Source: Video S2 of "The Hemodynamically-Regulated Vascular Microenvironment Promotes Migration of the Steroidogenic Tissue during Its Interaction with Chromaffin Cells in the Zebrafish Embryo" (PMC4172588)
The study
The authors change blood flow in zebrafish embryos with drugs or by gene knockdown, and test whether this affects the assembly of the interrenal gland, the fish counterpart of the adrenal gland. One drug is 2,3-butanedione monoxime (2,3-BDM), which acts on the contraction of the heart; it is applied from 1.5 days post-fertilization.

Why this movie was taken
It is the control for two companion movies of embryos in 2 or 6 mM 2,3-BDM. It shows a living wild-type embryo at 36 hours post-fertilization, without 2,3-BDM; whether it received vehicle is not stated. Single panel, colour transmitted-light view through a stereomicroscope with an eyepiece camera; there is no fluorescent marker. Anterior is to the left. The caption says the view is of the posterior cardinal vein, but nothing is labelled in the frames, so its exact position is unsure. Frame interval, playback speed and scale are not given, and many frames are repeats.

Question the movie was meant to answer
Is blood movement visible in this vein in a control embryo and, if so, what is it like?

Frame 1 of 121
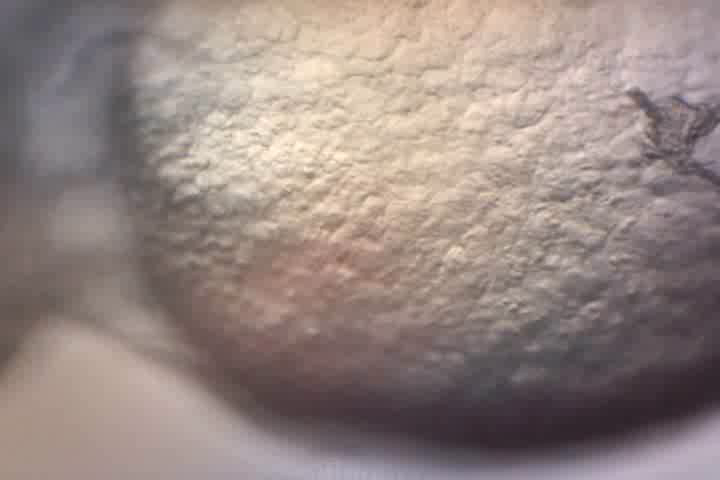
The system is the venous return of a 36-hour zebrafish embryo. At this age the heart normally drives primitive red cells out through the aorta. They return along the cardinal veins, and the common cardinal veins carry them over the yolk to the heart's inflow. Endothelial cells line these channels and sense the flow. The interrenal gland's steroid-producing cells assemble close to the posterior cardinal vein, so the study asks whether flow helps organise them. 2,3-BDM inhibits myosin and weakens the heartbeat; this embryo, without it, shows the baseline.

The yolk, the embryo's food store, fills most of the view, with blurred anterior tissue on its head side. A branched pigment cell, probably a melanophore, has spread over its rear upper part. The pebbled surface may combine the yolk's covering layers with blood cells beneath the skin, which have no label to separate them. A faint haemoglobin-like tint over the lower anterior yolk suggests pooled or passing red cells, perhaps in the broad common cardinal channel, though uneven lighting could contribute. No vessel wall is distinct enough to identify the posterior cardinal vein. A single frame cannot show whether blood is moving; that needs displacement of cells across later frames.

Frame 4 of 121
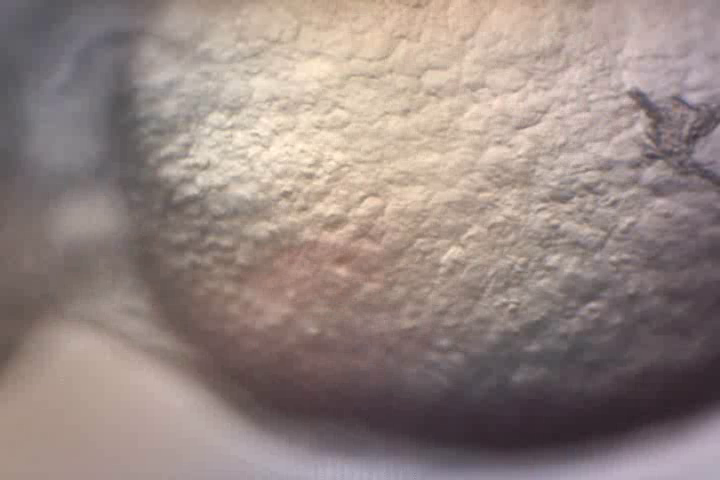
The heart has probably changed phase, and blood may be moving over the yolk. The first three frames are essentially repeats, and only the latest gives a new view. In it, the pale blurred tissue just ahead of the yolk, where the heart lies at 36 hours, goes from broad and diffuse to a tighter patch with a darker band beneath it. A contraction or refilling would do this, but no chamber is visible and one change is not a rhythm.

The melanophore and yolk margin hold their places, while the fine relief over the upper and middle yolk changes much more than the relief at the yolk's front and lower edges. Part of that grain matches a small shift down over the yolk and forward, as blood cells passing in a thin layer toward the heart would produce. One weak match in heavily compressed frames cannot establish flow. The haemoglobin-like tint stays over the same part of the yolk. A steady tint does not mean stalled blood, because a continuously perfused channel would look the same while its cells were replaced.

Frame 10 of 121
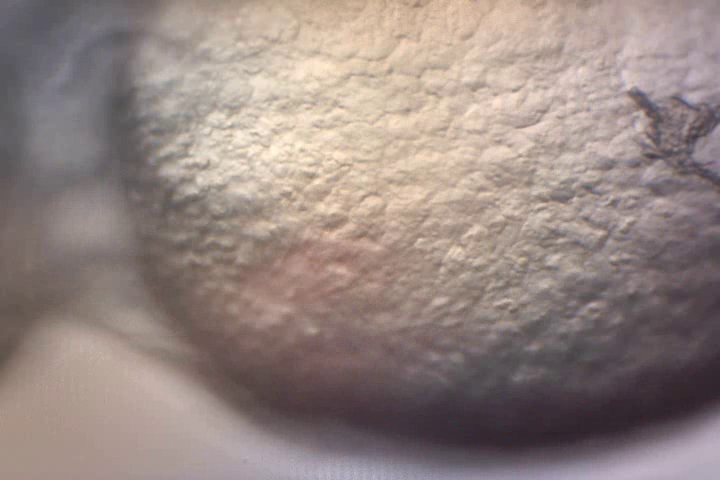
The heart is probably beating just ahead of the yolk, although no chamber can be made out. The blurred pale tissue there keeps its form for most of the interval. In the newest view its pale patch becomes dimmer and more spread out, and the tissue beneath it changes outline. The yolk edge and melanophore stay in place, so the whole embryo has not shifted. A contraction or filling of the heart would cause such a local change, although out-of-focus tissue could mislead.

Over the yolk, most large bumps and creases keep their positions, including those within the haemoglobin-like tint, so they probably belong to the yolk and its covering layers. A finer grain laid over them keeps changing across the upper and middle yolk, about four times as strongly as at the yolk's front and lower edges. Compression should not respect such a boundary, so a sheet of blood cells beneath the fixed surface is likely. The grain cannot be matched from one view to the next here, so the direction of flow is not shown in this interval.

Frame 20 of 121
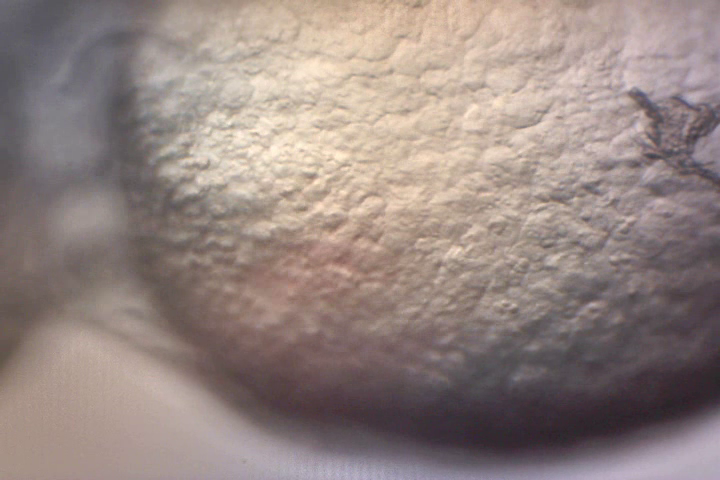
Blood is probably flowing over the yolk toward the heart. In the later views, fine grain spread across the upper and middle yolk shifts together down the yolk and forward, over a stationary surface of bumps and creases. Red cells carried in a broad, thin channel would move this way, and the direction fits venous return from the trunk side of the yolk to the heart's inflow. Single cells cannot be picked out, so the shared movement of the grain is the evidence. The channel is more likely the common cardinal vein than the posterior one, because it crosses the yolk.

The heart probably went through another part of its cycle: the pale patch just ahead of the yolk, spread out before, becomes compact and better defined by the end, while the tissue below it changes outline again. The yolk edge and melanophore do not move, so this is local motion, but no rate can be given. The haemoglobin-like tint persists near the lower front border of the moving grain, and the wrinkles nearer the yolk's front edge stay put.

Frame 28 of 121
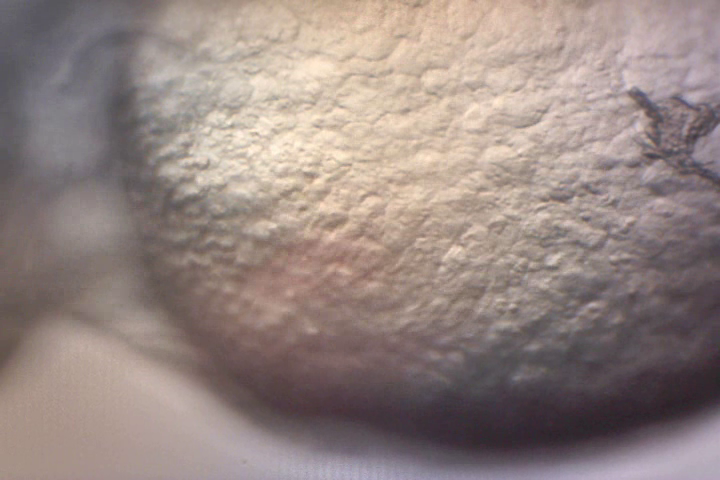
Blood keeps moving down and forward over the yolk, and this stretch shows it clearly. From frame 24 to 28 the fine grain across the mid-yolk advances by nearly the same distance in two successive steps, about a twentieth of the moving sheet's width each time, in the direction seen before. Two equal steps the same way fit a stream of red cells and not random flicker. The bright spot in the lower part of the tint brightens again at the same place, so it is probably a fixed feature of the covering layers that the stream passes beneath.

The heart is now more convincingly cycling. The pale tissue just ahead of the yolk stays compact for most of the interval, then fades and spreads in the last views, and the streaked tissue beneath it smooths out. This resembles the spread state seen earlier, so the region has gone from spread to compact and back while the yolk edge and melanophore kept their places. Repeated contraction and filling is the likeliest cause, although the rate is unknown.

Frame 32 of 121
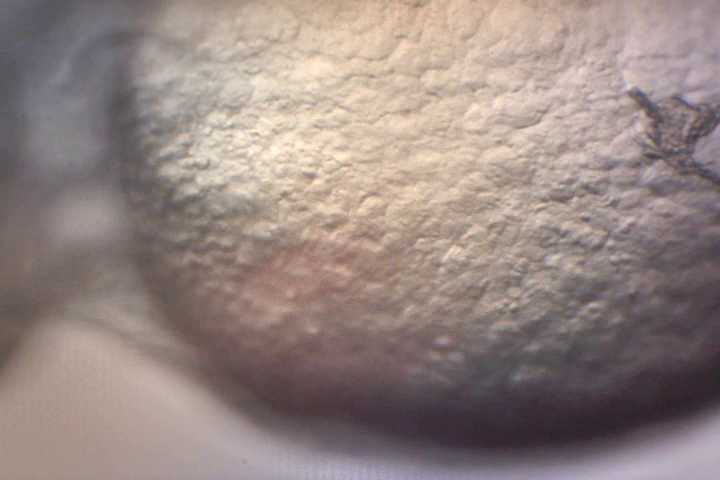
The heart has probably moved on to the next phase of its cycle. The pale tissue just ahead of the yolk, spread out at the start, is compact and sharp-edged again by the second view and stays so, while the streaks beneath it return. Another switch from spread to compact, with the yolk edge and melanophore still in place, fits a repeating heartbeat better than a single twitch or drift. Repeated frames prevent any estimate of rate, and I cannot say which form is contraction and which is filling.

Blood probably continues its course over the yolk. As the heart tissue goes from spread to compact, the mid-yolk grain moves down and forward by a longer step than in the previous interval, and the last step can be matched only weakly. A longer step could mean faster flow in this phase, or more time between the two views. The bright spot in the lower part of the tint stays put, as a fixed surface feature would.

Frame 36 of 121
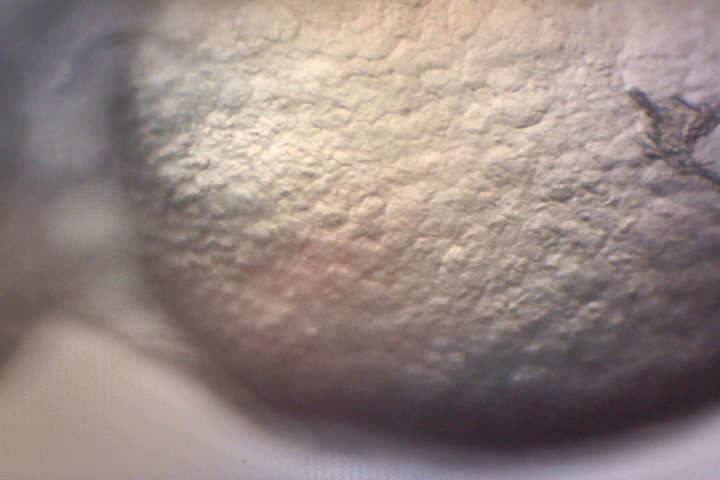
The heart has probably entered the opposite phase of its cycle again. The pale tissue just ahead of the yolk dims slightly, then fades and spreads by the end while the streaks below it soften, repeating the earlier compact-to-spread change. The yolk edge and melanophore stay in place.

The blood layer over the yolk keeps changing, although its movement is only weakly traced here. The best match for the mid-yolk grain is again a shift down and forward, but the views are far apart and the match is poor. The haemoglobin-like tint does not thicken with the spread state; its upper rear end is slightly weaker than before. Its bright points at the lower rear edge become less distinct, as they could when moving cells pass beneath a fixed surface. The amount of blood under the tint is therefore not shown to rise and fall with the beat.

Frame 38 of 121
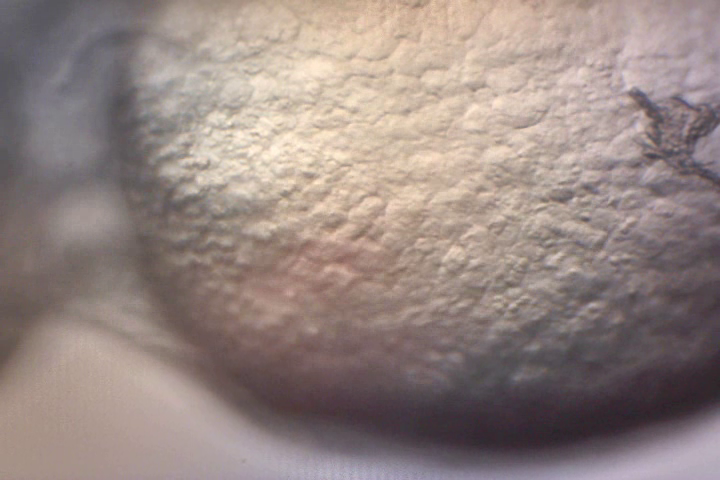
Blood streams on over the yolk while the heart changes phase. The mid-yolk grain makes a clear shift down and forward, about a twentieth of the moving sheet's width, in the same step in which the pale tissue just ahead of the yolk becomes compact and brighter and the streaks beneath it return. The yolk edge and melanophore stay in place, so the embryo has not moved. This is another spread-to-compact switch, which strengthens the case for a repeating beat, still without a measurable rate.

The haemoglobin-like tint stays over the same part of the yolk and is slightly stronger at its upper rear end. The change is small and could come from a little more blood there or from the image. The creases within it look crisper without travelling, so they probably lie in the surface above the stream.

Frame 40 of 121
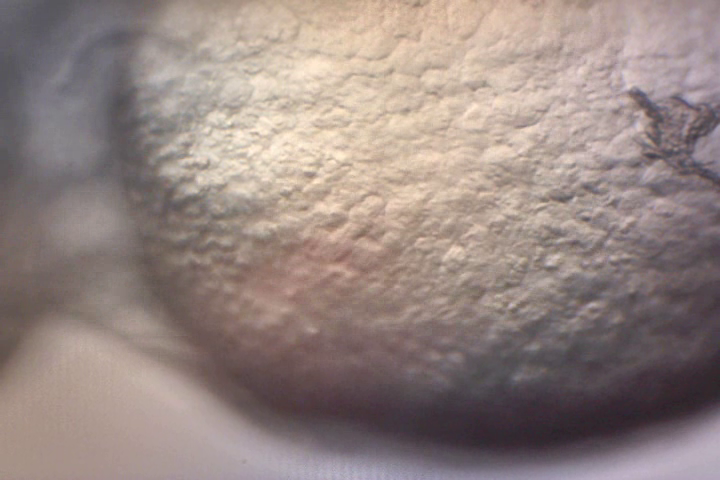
The heart has probably returned to the other phase of its cycle. The pale tissue just ahead of the yolk, compact in the last view, is now fainter and spread downward, and the streaks beneath it have smoothed out. The yolk edge and melanophore have not moved, so this is local motion. The form has now reversed within a couple of frames each way, as a regular beat would do, but repeated frames still prevent a rate from being read.

Blood again moves down and forward over the yolk, this time by nearly twice the previous step. The flow therefore keeps its direction whichever way the heart tissue changes. The longer step may be a surge, or simply a longer real time between views. The haemoglobin-like tint stays in place without a matching surge, and the bright spot in its lower part is clearer but fixed.

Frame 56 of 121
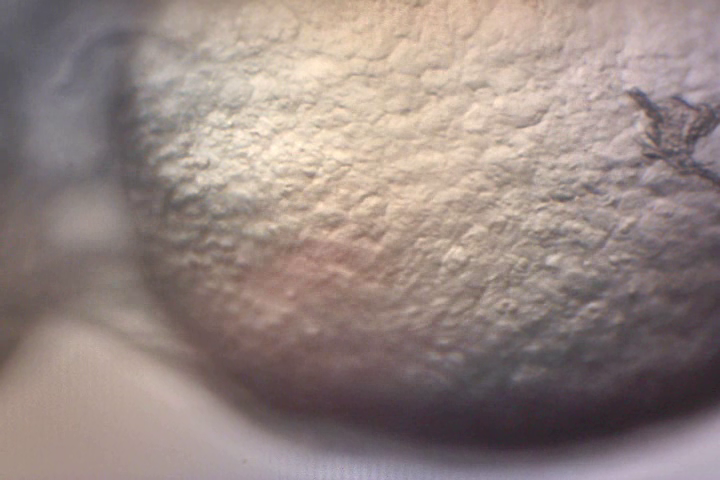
Blood keeps flowing down and forward over the yolk. In most steps where the mid-yolk grain can be matched, it moves the same way, by either a short distance or roughly twice that distance. Such a doubling is what unequal time between captured views would give, so it need not mean that the flow pulses. Where views are farther apart the grain can be replaced completely and the match is poor or lost.

The heart passes through intermediate forms. The pale tissue just ahead of the yolk leaves its spread state for a smaller patch, then stays soft and moderately broad over several views; in the newest view it is brighter with a firmer lower edge, but still broad and not fully compact. The yolk edge and melanophore stay in place. A bright crease near the upper rear end of the haemoglobin-like tint sharpens, dims and sharpens again without leaving its place, so it belongs to the covering layers and not to the moving blood.

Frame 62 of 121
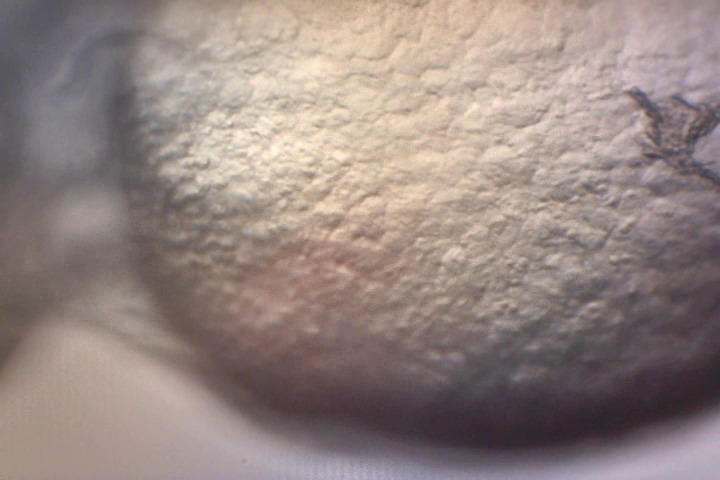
The heart probably goes through most of a beat here. The pale tissue just ahead of the yolk narrows to a compact patch with a dark band beneath it, broadens again as the band is lost, and is compact once more at the end with the band restored. The yolk edge and melanophore stay in place. The reversals come in successive new views, so slower drift of the embryo or focus is unlikely.

Blood moves down and forward over the yolk in every one of these steps. The mid-yolk grain advances by about the same distance while the heart tissue narrows on two occasions, and by about twice as much while it broadens in between. Flow is therefore continuous in direction through the beat. Whether the larger step is a surge of venous return or a longer gap between views cannot be told. The haemoglobin-like tint remains near the lower front border of the stream, and the crease at its upper rear end sharpens again in place.

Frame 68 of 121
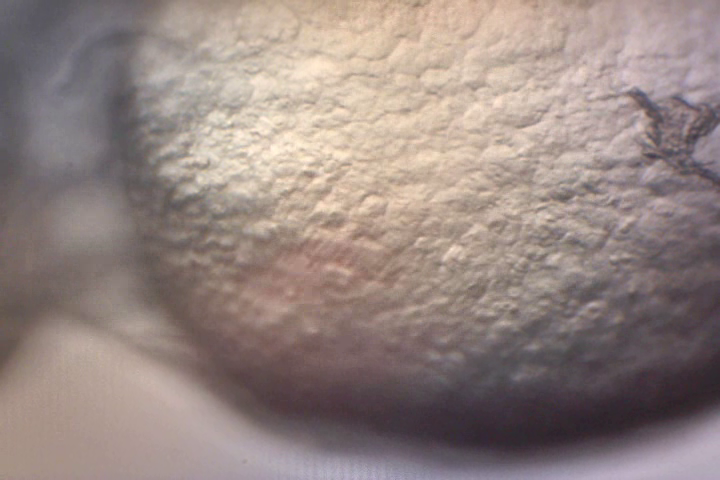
The heart is probably beating steadily, and this stretch continues the alternation. The pale tissue just ahead of the yolk goes from compact to faint and spread, back to compact, then to faint and spread again. The streaks beneath it smooth out and return in step, while the yolk edge and melanophore stay in place. Such a repeated return to the same two forms fits contraction and refilling far better than a twitch or drift. The true rate is still unreadable, because whole beats could fall between views.

Blood continues down and forward over the yolk. The mid-yolk grain makes a long step, then a shorter one, then a weaker and still shorter one in the same direction. Uneven time between views could give this spread of lengths. Red cells keep the channel filled, since the haemoglobin-like tint never disappears, and its density does not follow the heart. The bright spot in its lower part again stays put.

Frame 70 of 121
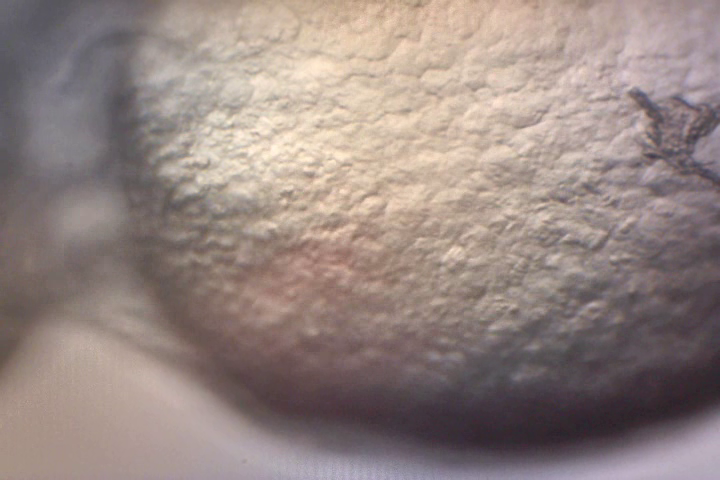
The heart has probably switched phase once more. The pale tissue just ahead of the yolk, faint and spread before, becomes compact and brighter in a single step after one repeated view, and the darker band beneath it returns. The yolk edge and melanophore stay in place, so this continues the likely beat, still without a readable rate.

In the same step blood moves a long way down and forward over the yolk: the mid-yolk grain advances by about a tenth of the moving sheet's width. A step this long has accompanied the opposite change of the heart tissue too, so it does not mark one phase of the beat. The crease and small bright points within the haemoglobin-like tint soften, and the tint looks slightly stronger at its upper end, as passing cells could cause, while the wrinkles nearer the yolk's front edge keep their shape.

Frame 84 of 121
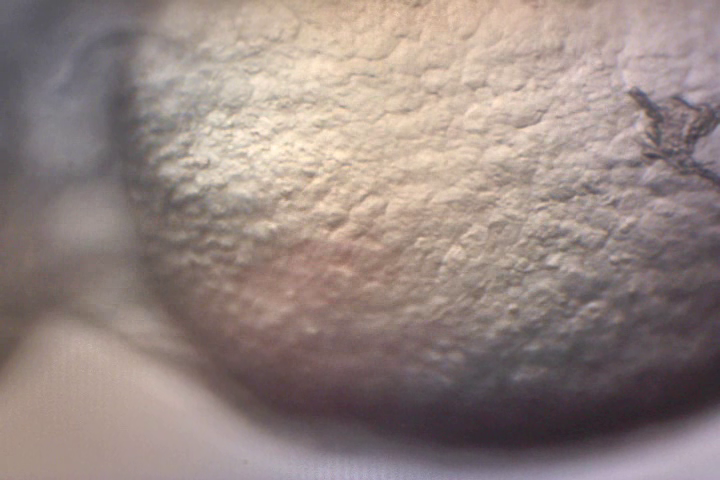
Blood keeps streaming down and forward over the yolk while the heart beats. The mid-yolk grain makes three clear steps in that direction, one long and two short, and cannot be matched across the two widest gaps between views. It changes all through the interval, while the relief at the yolk's front and lower edges holds still, so a bounded moving layer lies beneath a fixed surface.

The pale tissue just ahead of the yolk starts compact, passes through less distinct intermediate forms, and ends faint and spread downward with the darker band beneath it mostly gone. The melanophore holds its place. The intermediates suit a chamber wall moving through its cycle, sampled at irregular points, better than a switch between two fixed states, but they give no rate. The haemoglobin-like tint persists with only slight changes in density. The bright spot in its lower part stays put, as do the wrinkles nearer the yolk's front edge.

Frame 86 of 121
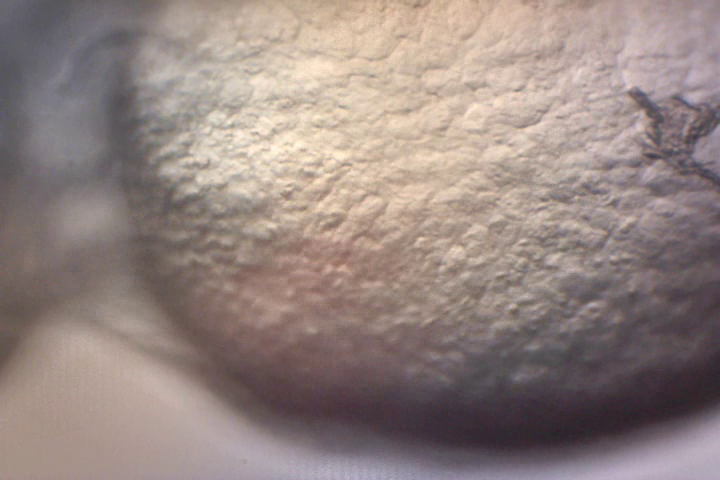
The heart has probably moved to another phase of its cycle. After one repeated view, the pale tissue just ahead of the yolk shrinks from its broad, spread form to a smaller patch with softer edges, and the tissue beneath it becomes greyer, while the yolk edge and melanophore stay in place. The patch is less sharply bounded than in the fully compact state, so this is probably an intermediate point in the beat, but the phases cannot be assigned.

Blood takes a long step down and forward over the yolk at the same time. The grain across the mid-yolk moves together, as it does in a stream of red cells, and the fixed wrinkles near the yolk's front edge keep their places. Relief over the rear yolk changes as well, because the moving sheet extends well beyond the tint. The haemoglobin-like tint becomes slightly weaker at its upper end, so a longer shift of the grain does not mean more blood there.

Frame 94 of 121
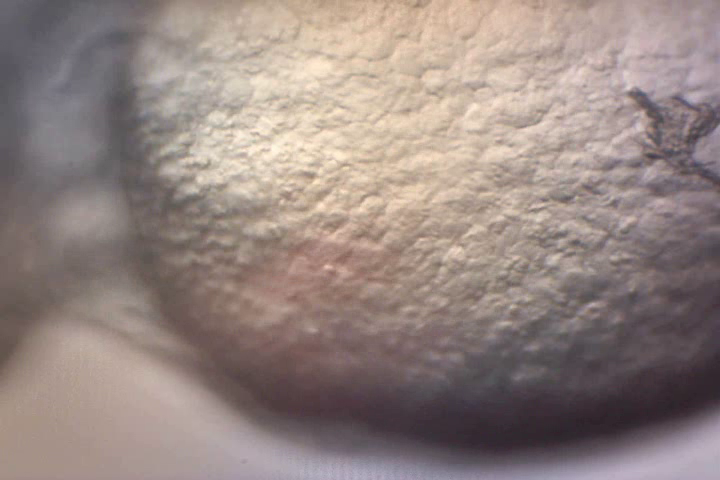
The heart probably completes another change of phase. The pale tissue just ahead of the yolk starts small and soft-edged, passes through a broader intermediate form, and ends brighter and better defined with a darker band beneath it. The yolk edge and melanophore stay still, so the motion remains local, but repeated views still hide the rate.

Blood continues down and forward over the yolk. The grain cannot be matched over the widest gap between views, but over the last step it advances by about a tenth of the moving sheet's width. At the upper end of the haemoglobin-like tint, fine parallel streaks appear midway and fade by the end, which fits cells passing there, though compression may contribute. The bright crease goes from a pair of spots to a short arc and back to small points without travelling, so it is a fixed feature seen through or above a changing layer. The tint persists with only slight changes in density.

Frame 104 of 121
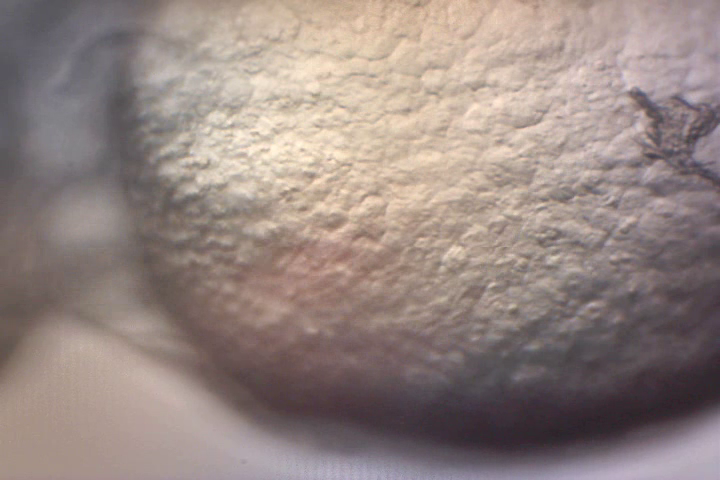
The heart probably changes phase at the end of this interval. The pale tissue just ahead of the yolk stays compact through the first views, with a dark band and clear streaks beneath it. In the newest view it broadens downward, the band is lost and the streaks smooth out, while the yolk edge and melanophore hold still. The long compact stretch need not mean that the heart paused: its views are spaced widely, and a beating heart caught at similar points in its cycle would look the same.

Blood is still moving down and forward over the yolk. Across the wide gaps the mid-yolk grain is replaced too completely to match, but in the last step it shifts together in the usual direction. The haemoglobin-like tint persists over the same part of the yolk without emptying. The bright crease at its upper end softens, returns and softens again, all in place, and the bright spot lower down also stays put, so both are fixed features.

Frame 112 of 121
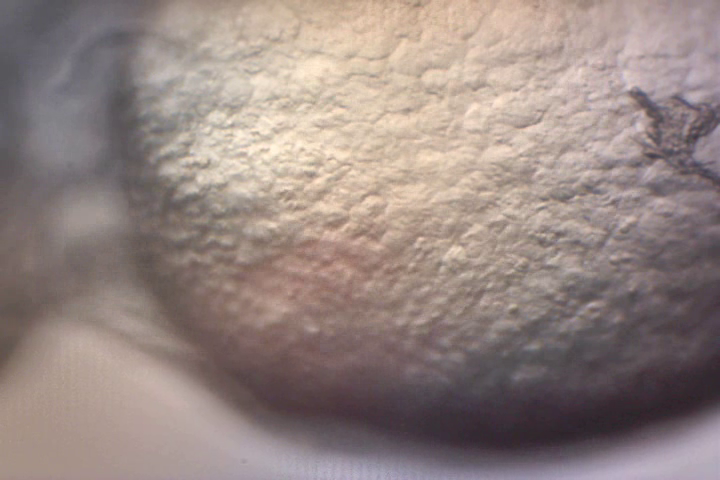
Blood flows steadily over the yolk, and this is the clearest stretch of it. In four successive steps the mid-yolk grain advances down and forward by nearly the same distance, about a twentieth of the moving sheet's width each time. Red cells carried toward the heart's inflow would do this, and the even steps show no stop or reversal.

The heart goes through its cycle over the same views. The pale tissue just ahead of the yolk goes from broad to compact, back to broad, through an intermediate form and to compact again, with the dark band beneath it returning each time. The yolk edge and melanophore hold still. Similar forward steps during opposite changes of the heart tissue suggest that any pulse is weak by the time blood crosses this wide channel, although sampling is too sparse to exclude one. In the last view the haemoglobin-like tint is slightly denser at its upper end and fine slanting streaks cross it, as passing cells could produce, while the bright spot lower down stays put.

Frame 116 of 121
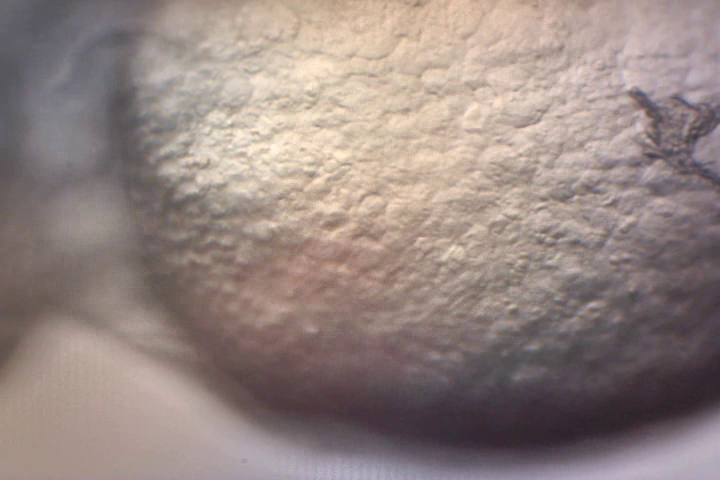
The heart probably enters its spread phase again. The pale tissue just ahead of the yolk is compact through the first views, then in a single step becomes fainter and extends downward while the darker band beneath it largely disappears. The yolk edge and melanophore stay in place, so this is again local motion of the kind expected from a beat, with no readable rate.

Blood continues down and forward over the yolk in that same step, by the same short distance as in the previous interval; the step before it cannot be matched. The haemoglobin-like tint turns more even and slightly weaker in the last view, and its upper border is less definite, so the layer may be redistributing. The bright crease at its upper end first returns in its old place and then softens. It is a fixed feature whose visibility varies, while the finer grain around it is what moves.

